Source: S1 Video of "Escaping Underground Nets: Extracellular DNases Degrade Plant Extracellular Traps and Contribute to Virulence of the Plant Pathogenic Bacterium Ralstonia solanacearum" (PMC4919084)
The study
The authors mix the soil-borne bacterial wilt pathogen Ralstonia solanacearum with root border cells, loosely attached cells that cover the root tip and produce a matrix of protein, polysaccharide and DNA. They examine how the two interact and test the part played by two predicted secreted DNases of the bacterium, NucA and NucB, using mutants and purified enzymes.

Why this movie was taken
It is the early recording of the wild-type strain, GMI1000, to be compared with later recordings of wild type and of a mutant lacking both DNases. About 10,000 border cells from 2-day-old pea seedlings were mixed with 10^7 bacteria and filmed immediately after inoculation. Single panel, transmitted light microscopy at 400X; no fluorescent marker is mentioned, so colour reports nothing specific. No labels, clock or scale bar are visible; frame interval and duration are not stated. The file has 2300 frames.

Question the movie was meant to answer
How do wild-type bacteria move and where are they located around pea border cells soon after mixing?

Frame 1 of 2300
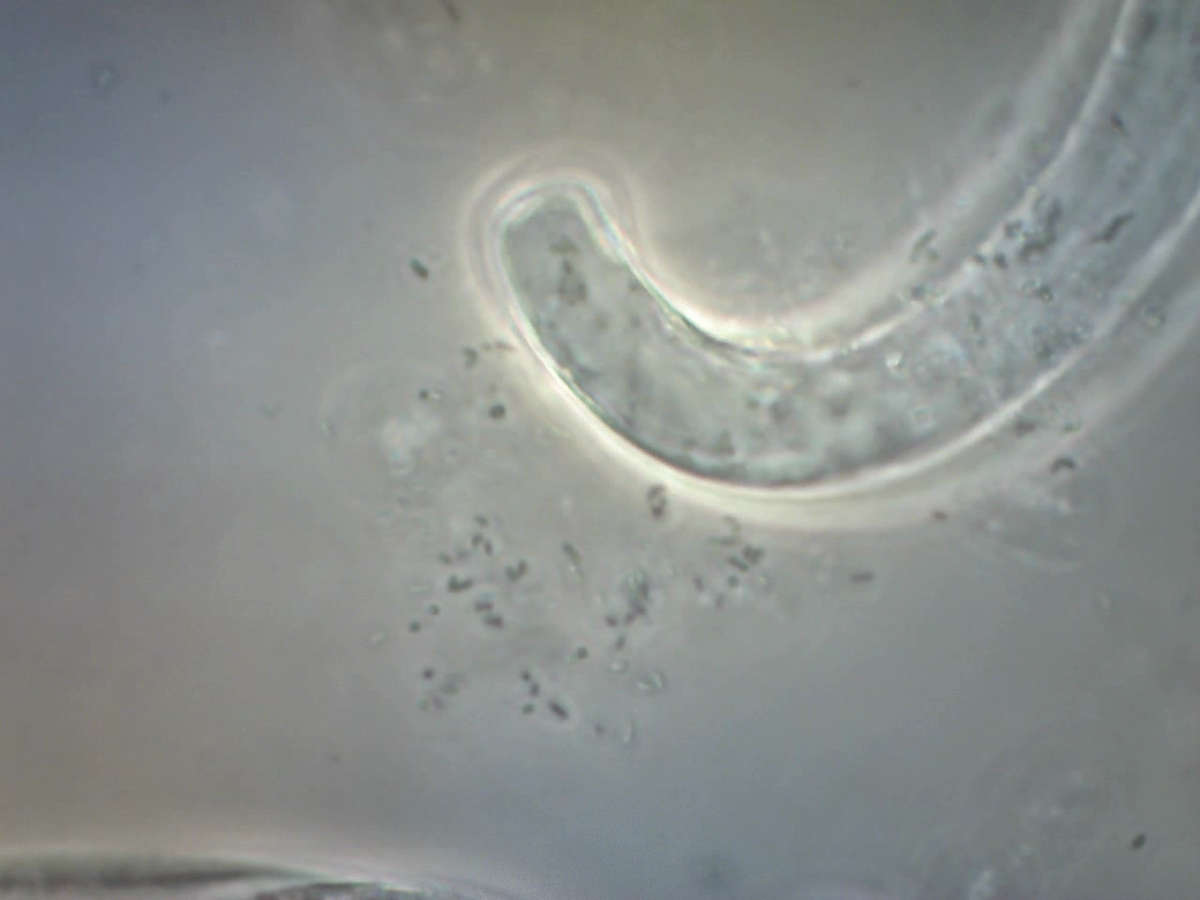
A pea root cap sheds living border cells that surround themselves with a secreted matrix of protein, polysaccharide and extracellular DNA. In work on root tips, this matrix can hold microbes away from the growing tip, much as the DNA traps of neutrophils do. Ralstonia solanacearum normally swims with flagella and must pass this barrier to enter the root; its predicted secreted nucleases, NucA and NucB, could cut the DNA holding it. This recording sets the wild-type starting point: do the bacteria swim freely just after mixing, or are they already held near the plant cells?

One long, curved border cell dominates the scene, with an intact-looking wall and granular contents that suggest, but do not prove, that it is alive; part of another probable border cell lies at the edge. Bacteria, seen as short dark rods and dots (probably rods viewed end-on or tilted), are unevenly spread. Many gather in a loose patch off the cell's convex flank, others lie over or under its shaft, and the open medium holds few. Most in the patch do not touch the wall, so an unseen matrix may be holding them, though chance clumping or settling could look the same. The bright rim is a phase halo, not the matrix. Only later frames can show whether they swim, jiggle in place or stay fixed.

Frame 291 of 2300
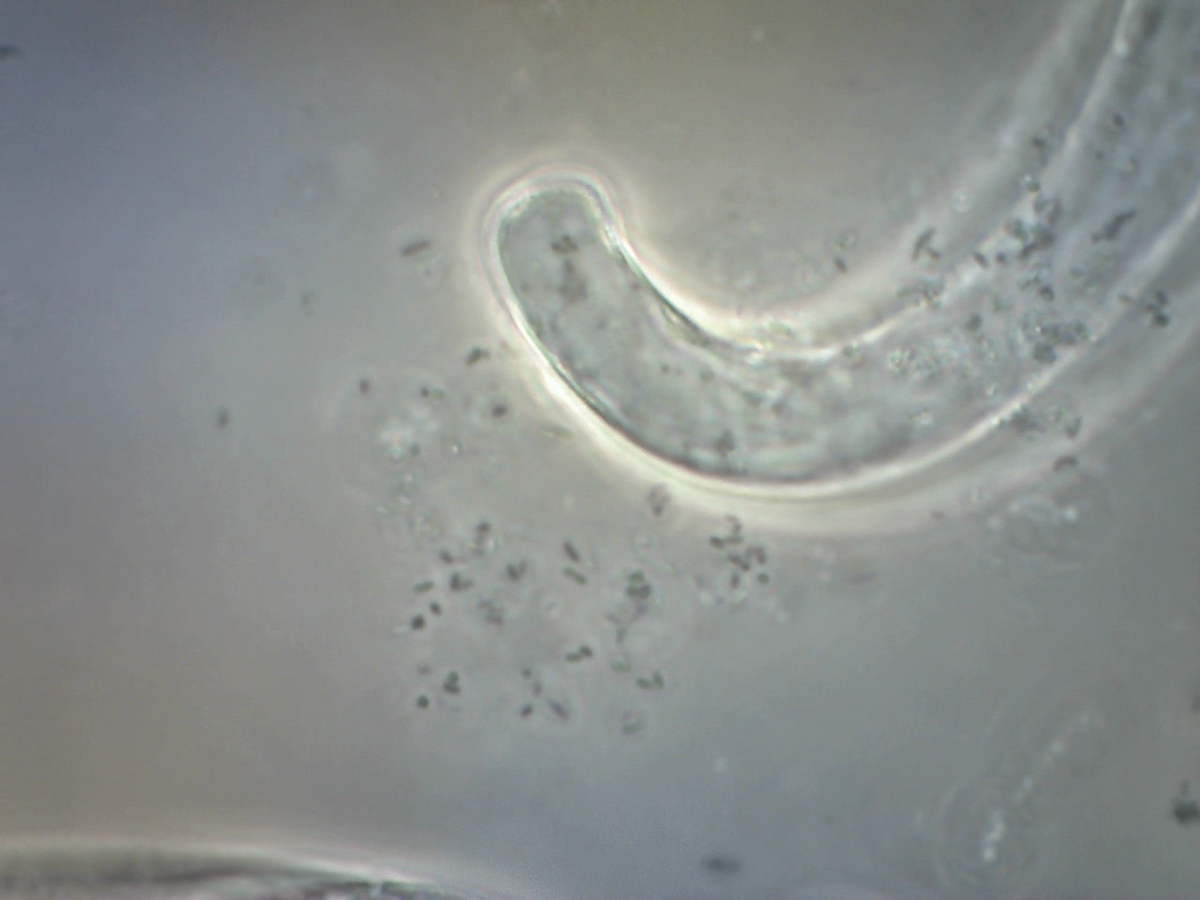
Most bacteria beside the border cell are being held in place, while the few in the open medium include real swimmers. Across the interval, many rods in the patch off the convex flank keep their positions and neighbours while some tilt or turn, as cells would if confined in a soft gel. A rod just off the cell's tip likewise changes orientation but barely leaves its spot, so the holding zone may extend beyond the obvious patch.

A focus shift midway brings other rods into view both in the patch and around the shaft, so their appearance is not new recruitment. It does suggest that the patch has depth, which weakens simple settling on the glass. An invisible border cell matrix is the likelier holder, though a clump of bacteria remains possible, and nothing here identifies DNA as the binding material.

Late in the interval a bacterium comes into focus just off the outer edge of the patch and runs several body lengths outward. Soon afterwards one, perhaps the same cell, turns out there and runs on alongside the patch in a new direction. Such quick, turning runs are swimming, presumably flagellar, so the culture contains motile cells and the stillness of the patch is not simply a lack of motility. The patch shows no clear dispersal.

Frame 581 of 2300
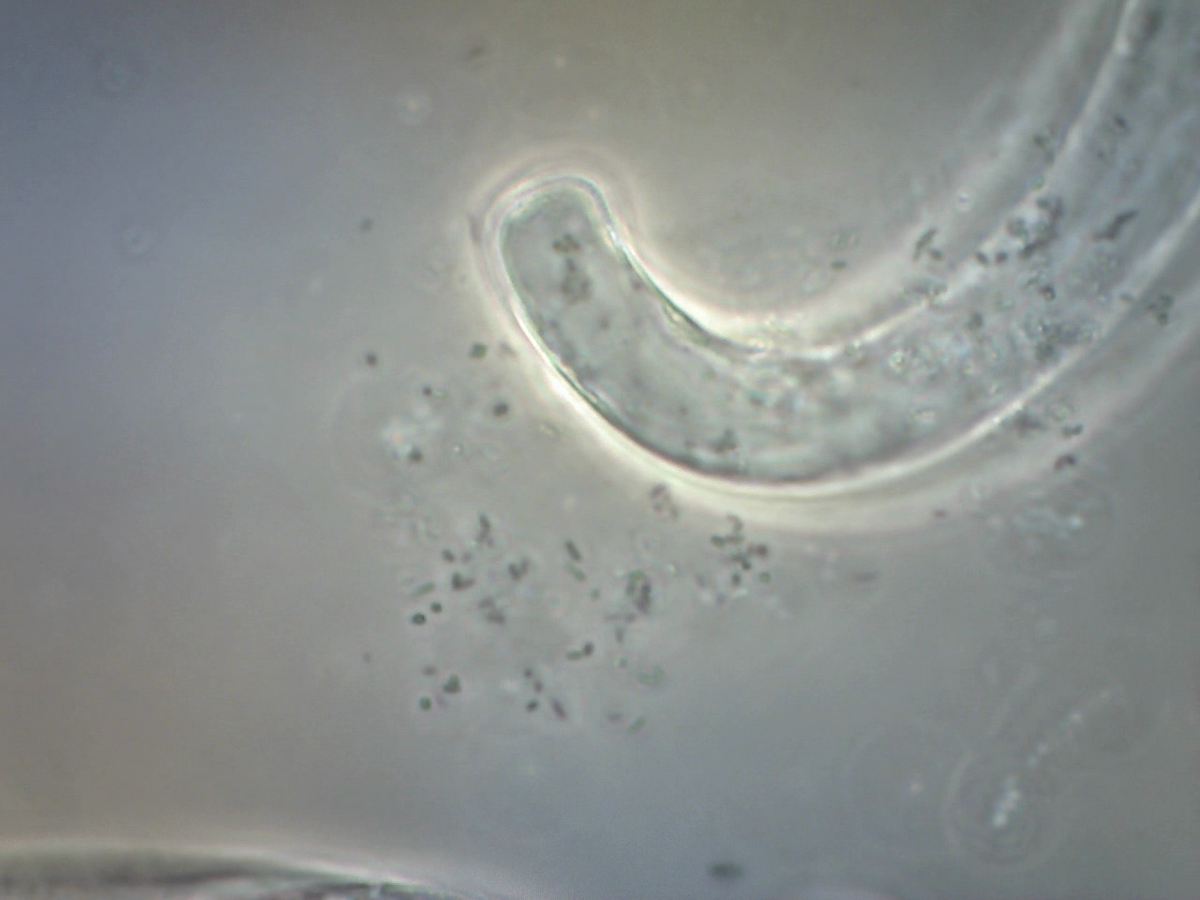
A swimming bacterium explores the medium near the border cell's tip while the patch bacteria stay confined. It runs in from the open medium, covering about ten body lengths in sixteen frames, then turns repeatedly in front of the tip, at one point almost touching the rod already there. It, or a companion, next slows beside the pale material above the patch, lingers, and is lost from view. Another bacterium far out also makes a curved run. These movements are tens of times faster than the drift and change direction freely, so they are swimming, and nothing in front of the tip prevents it.

The rod off the tip shifts gradually inward and turns roughly parallel to the wall, ending within the optical halo, so contact is uncertain. This corrects my suggestion that it was held in place. Its slow approach looks like drift, especially as a distant clump leaves the field in a similar direction.

Patch rods keep almost the same arrangement, and one near the convex flank keeps changing its apparent orientation without leaving. Being able to turn but not travel suggests a loose tether or soft gel, probably border cell matrix, though bacterial clumping or adhesion to the glass could contribute. There is no visible sign of the patch being released.

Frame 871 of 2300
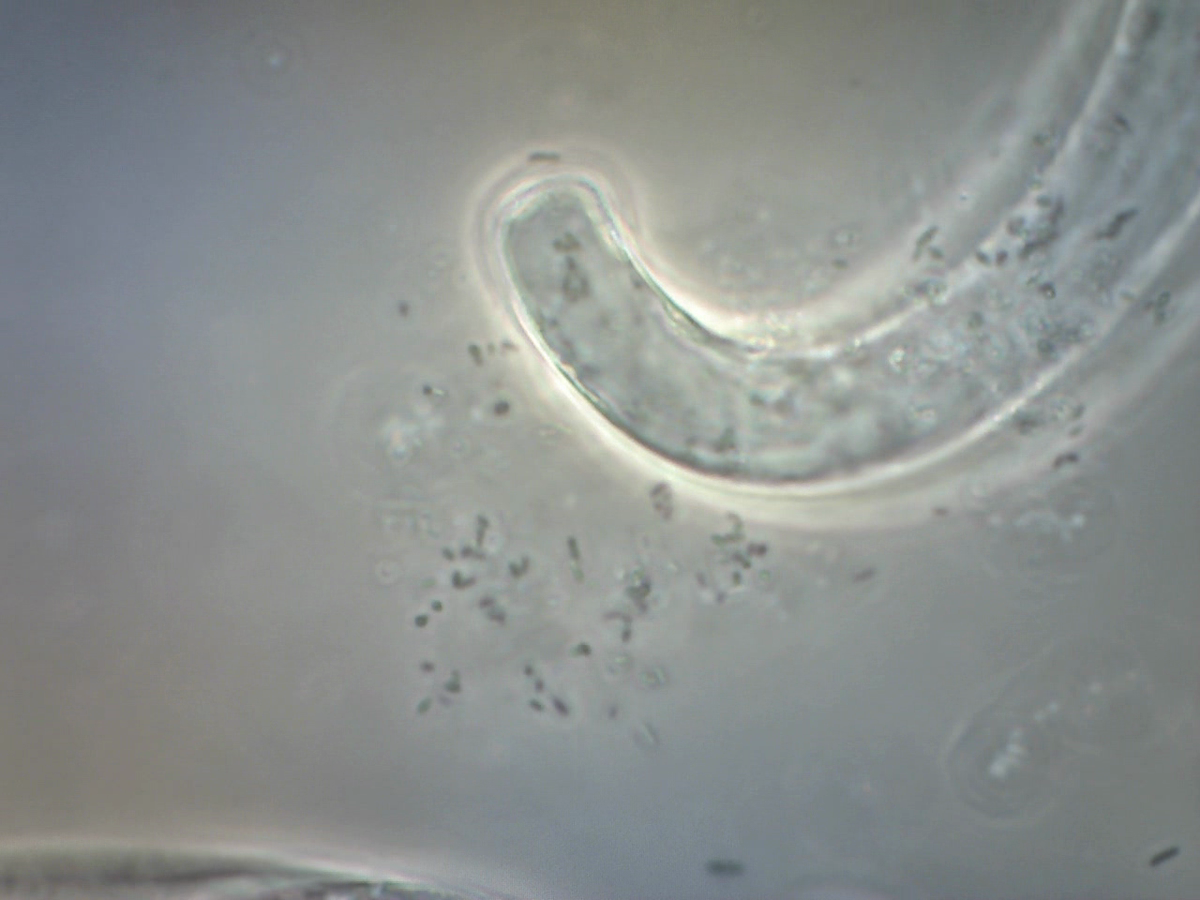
Bacteria in the patch remain anchored while the rod at the border cell's tip slides around the wall, so holding is local. That rod leaves the side of the tip, follows its curve over the apex, turning as it goes, and advances little at the end. It has not attached firmly, and any matrix there must be too thin or loose to stop it. The slow passage looks more like fluid drift around an obstacle than swimming, although weak swimming along the surface is possible.

A bacterium just outside the patch moves about three body lengths in much the same general direction, and another creeps in from the field edge, which supports a shared drift. By contrast, far from the border cell brief runs cross several body lengths within a few frames, in opposing directions. These look like swimmers passing through the focal plane, against which the drifting rods seem barely motile.

The patch keeps its layout: its rods tilt or turn, and one on its outskirts rotates without leaving. If drift also reaches this zone, something must resist it, probably patchy border cell matrix, though clumping or adhesion to glass remains possible. No release is visible.

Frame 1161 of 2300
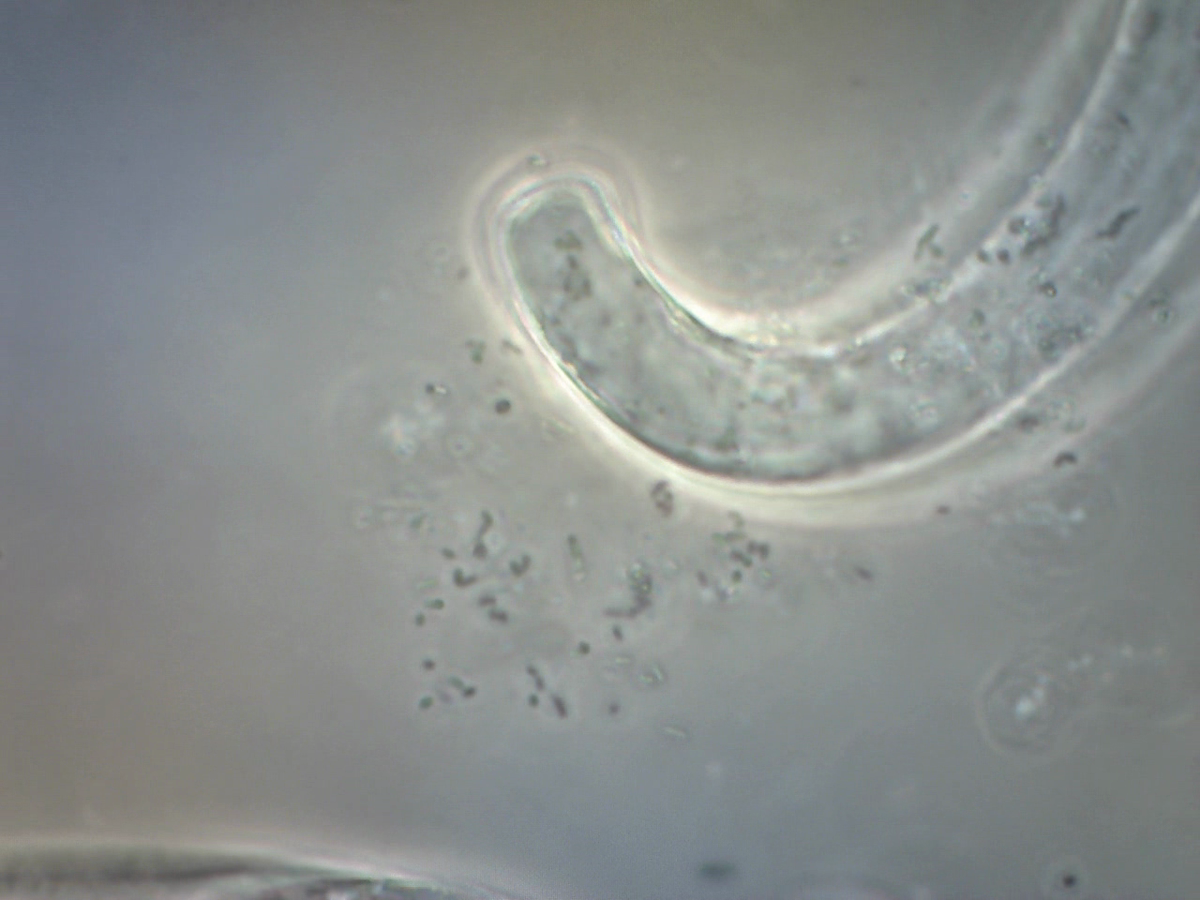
The bacterium at the border cell's apex has stopped travelling, so the holding zone may reach the tip after all. It swings from lying along the wall to appearing as a dot, probably viewed end-on, yet stays at the same spot. This revises my view that any matrix there was too weak to stop it: a loose tether or one-ended adhesion is plausible, though a stagnant pocket of fluid could also stall it.

General loss of drift is less likely, because the bacterium that was moving outside the patch has gone about three body lengths further toward the tip. In the open medium, another rod turns over and leaves.

At least one swimmer shows what an unrestrained, motile cell does here. It comes within about three body lengths of the stalled rod, dips out of focus, reappears and darts off into the far medium in a few frames. The fluid outside the apex therefore does not trap bacteria in general; whatever stalls the rod acts close to the wall, or the rod itself is not swimming.

The patch persists. A lone rod on its outskirts keeps pivoting in place, and some patch members reorient, so they remain rotationally free but confined. I see no release, and what binds them remains unidentified.

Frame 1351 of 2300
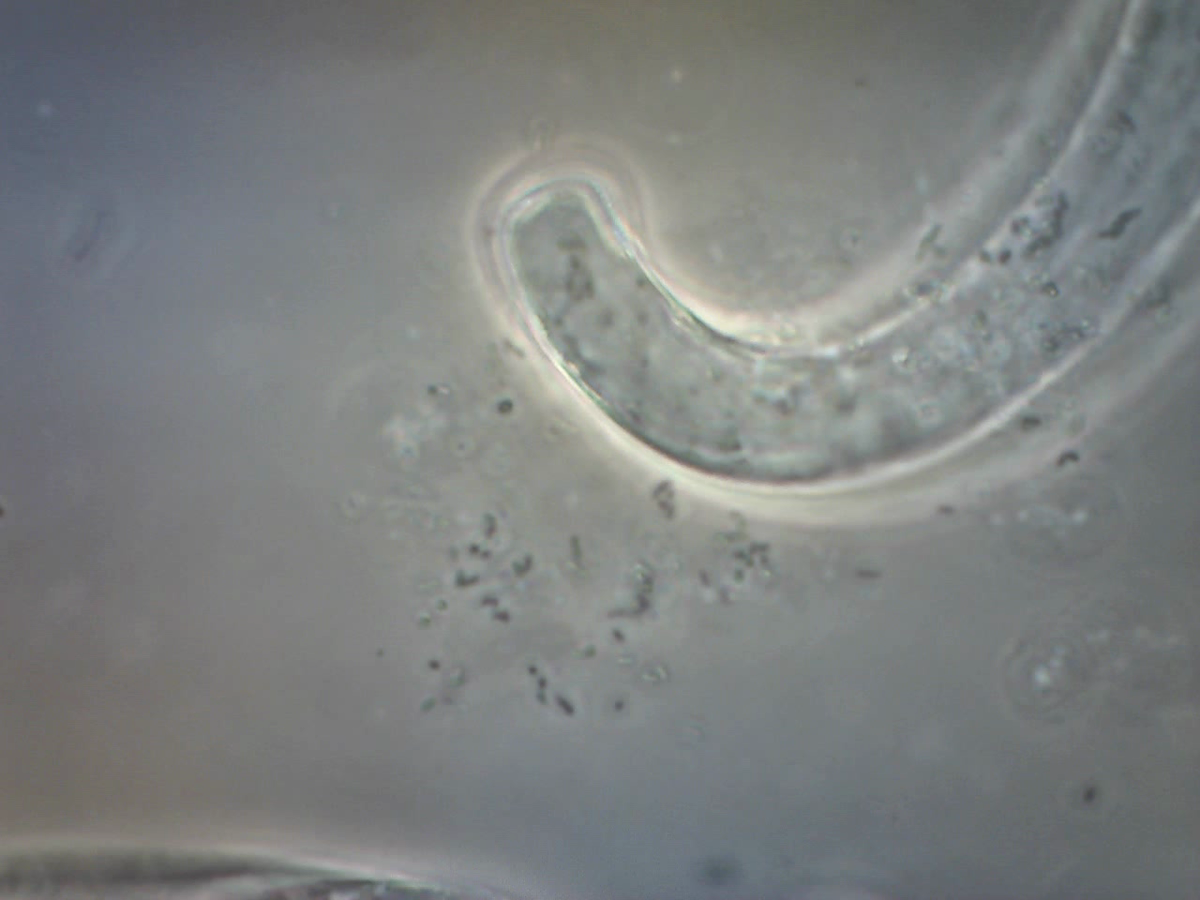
The bacterium at the border cell's apex has come loose, so the hold there was brief at best. It turns along the wall again, fades, and is last seen, if it is the same cell, as a blurred body a body length or two outside the apex. It has probably also moved out of the focal plane. My suggestion that the holding zone reaches the tip is therefore weakened; a fleeting contact or slack fluid explains the pause better.

The bacterium that had been moving in from outside the patch now creeps along the side of the tip toward the apex, close to the path the first one took. Repeated use of that route fits fluid drift around the cell. In the open medium, a rod enters, turns as it advances, then slows without visible obstruction, so slowing alone does not prove capture.

Against this traffic, most patch bacteria keep their layout, and the lone rod on its outskirts still only pivots. Persistent anchoring remains confined to the patch, probably by matrix, with no release visible.

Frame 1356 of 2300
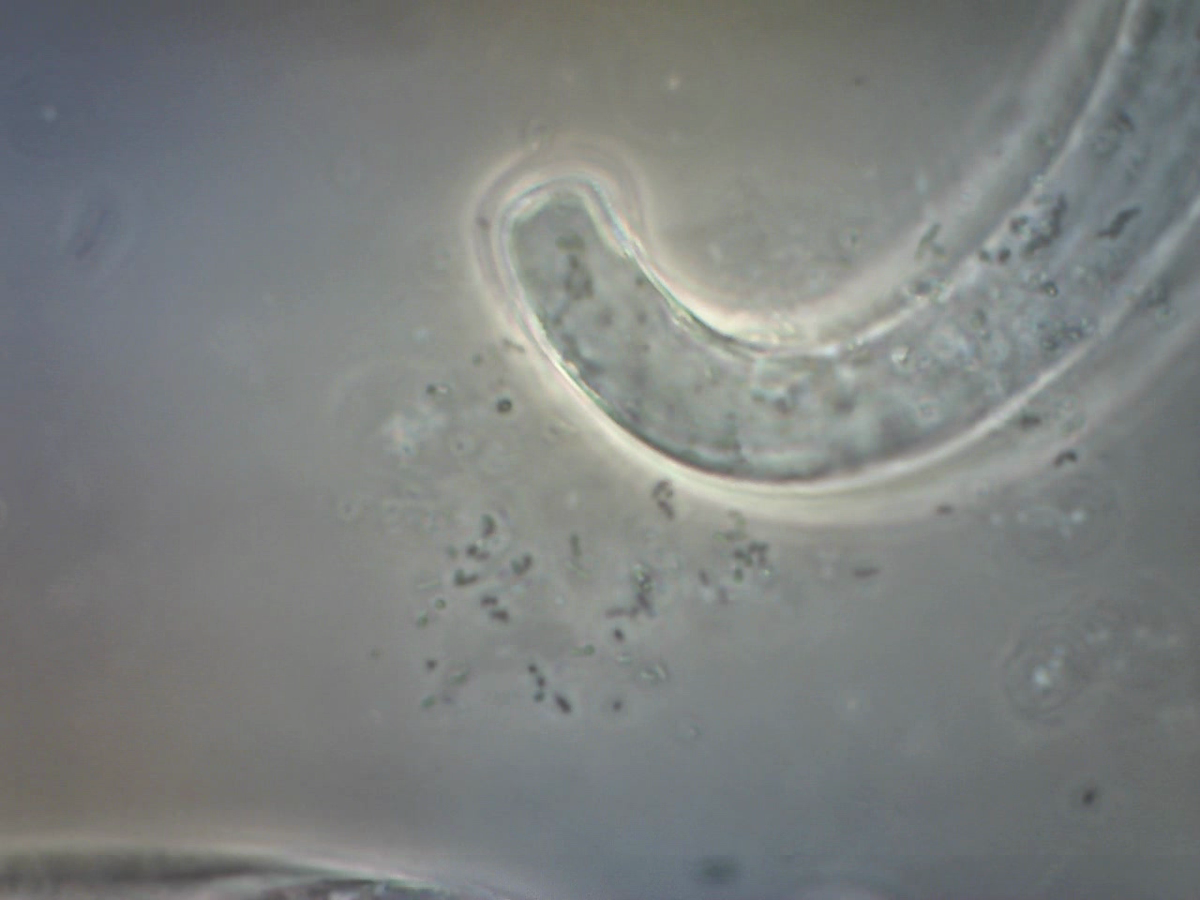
The system is essentially unchanged over these few frames, so the patch bacteria show no new release or recruitment. The rods off the convex flank keep their spacing and neighbours, as do the small cluster and single rod nearer the shaft. The whole field dims abruptly about here, and plant cells and patch shift together by a small fraction of a body length, so the recording may have been briefly interrupted or the exposure changed. Tiny displacements across this point therefore say little about bacterial movement, while the intact layout on both sides shows that nothing large happened in any gap.

Stillness this brief adds little to the longer evidence for anchoring and says nothing about whether DNA is involved. The bacterium beside the border cell's tip stays a compact dark dot just outside the wall, and its travel toward the apex cannot be judged over so short a step. No bacterium makes a clear swimming run in these few frames.

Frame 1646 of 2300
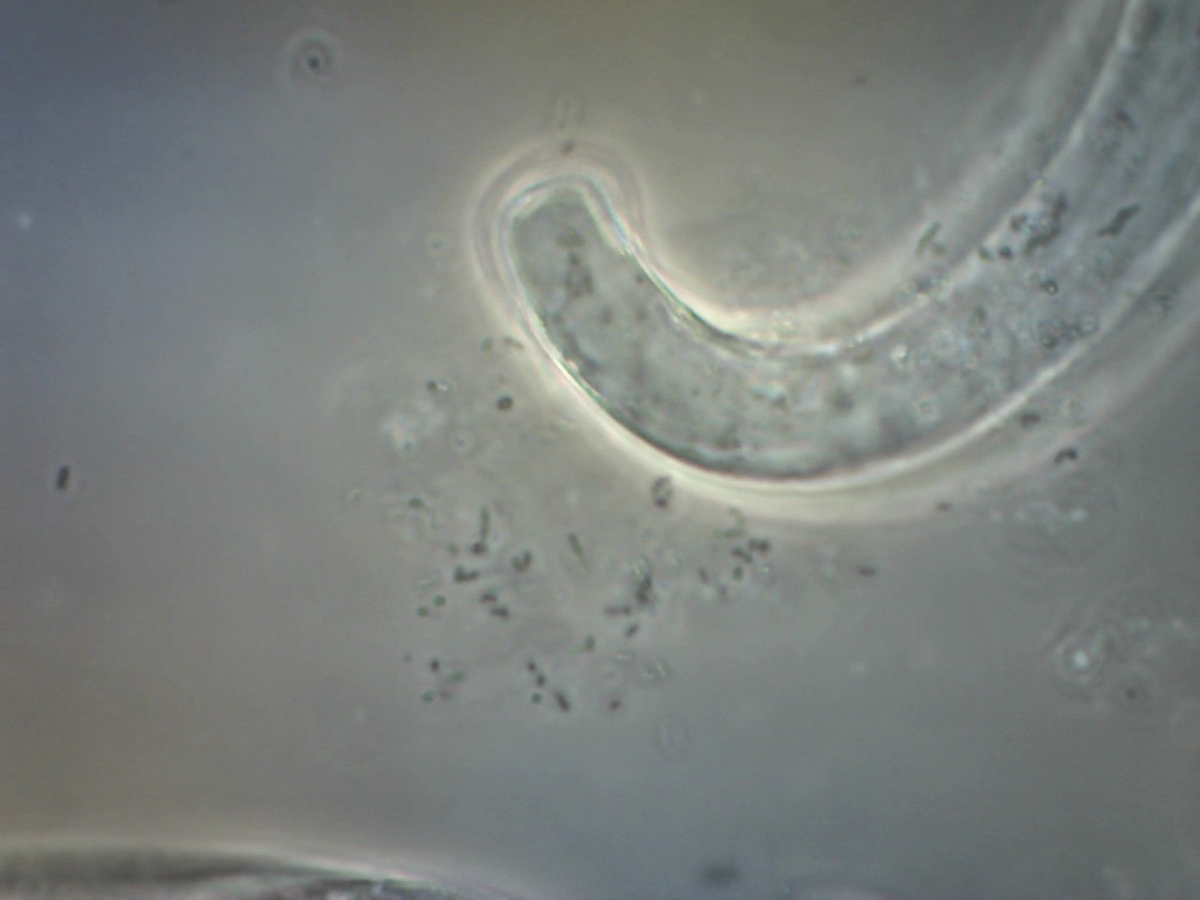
A swimming bacterium probes the outer side of the patch and gets away, while the patch bacteria stay anchored. It comes from the medium beside the border cell's shaft, zigzags toward the patch, and for a few frames mingles with the outermost rods. It then swims back out and drops from focus. Contact with the patch edge therefore does not always mean capture: the hold may be weak at the edge, may need longer contact, or may lie at a different depth from the swimmer. Earlier in the interval another swimmer runs about ten body lengths past the outer side of the patch, toward the second border cell, without stopping.

Flow still carries the slower, unattached material. Far out, an out-of-focus body moves steadily many body lengths in the direction of the earlier drift and sharpens as it goes, and a refractile, probably non-bacterial clump shifts broadly that way. The bacterium that was approaching along the tip creeps on to the apex at a similar slow pace.

Patch rods mostly keep their layout, and the outlying rod still pivots. Swimmers at their very edge make the contrast plain: patch members are restrained rather than merely sharing a still fluid. No general release is visible.

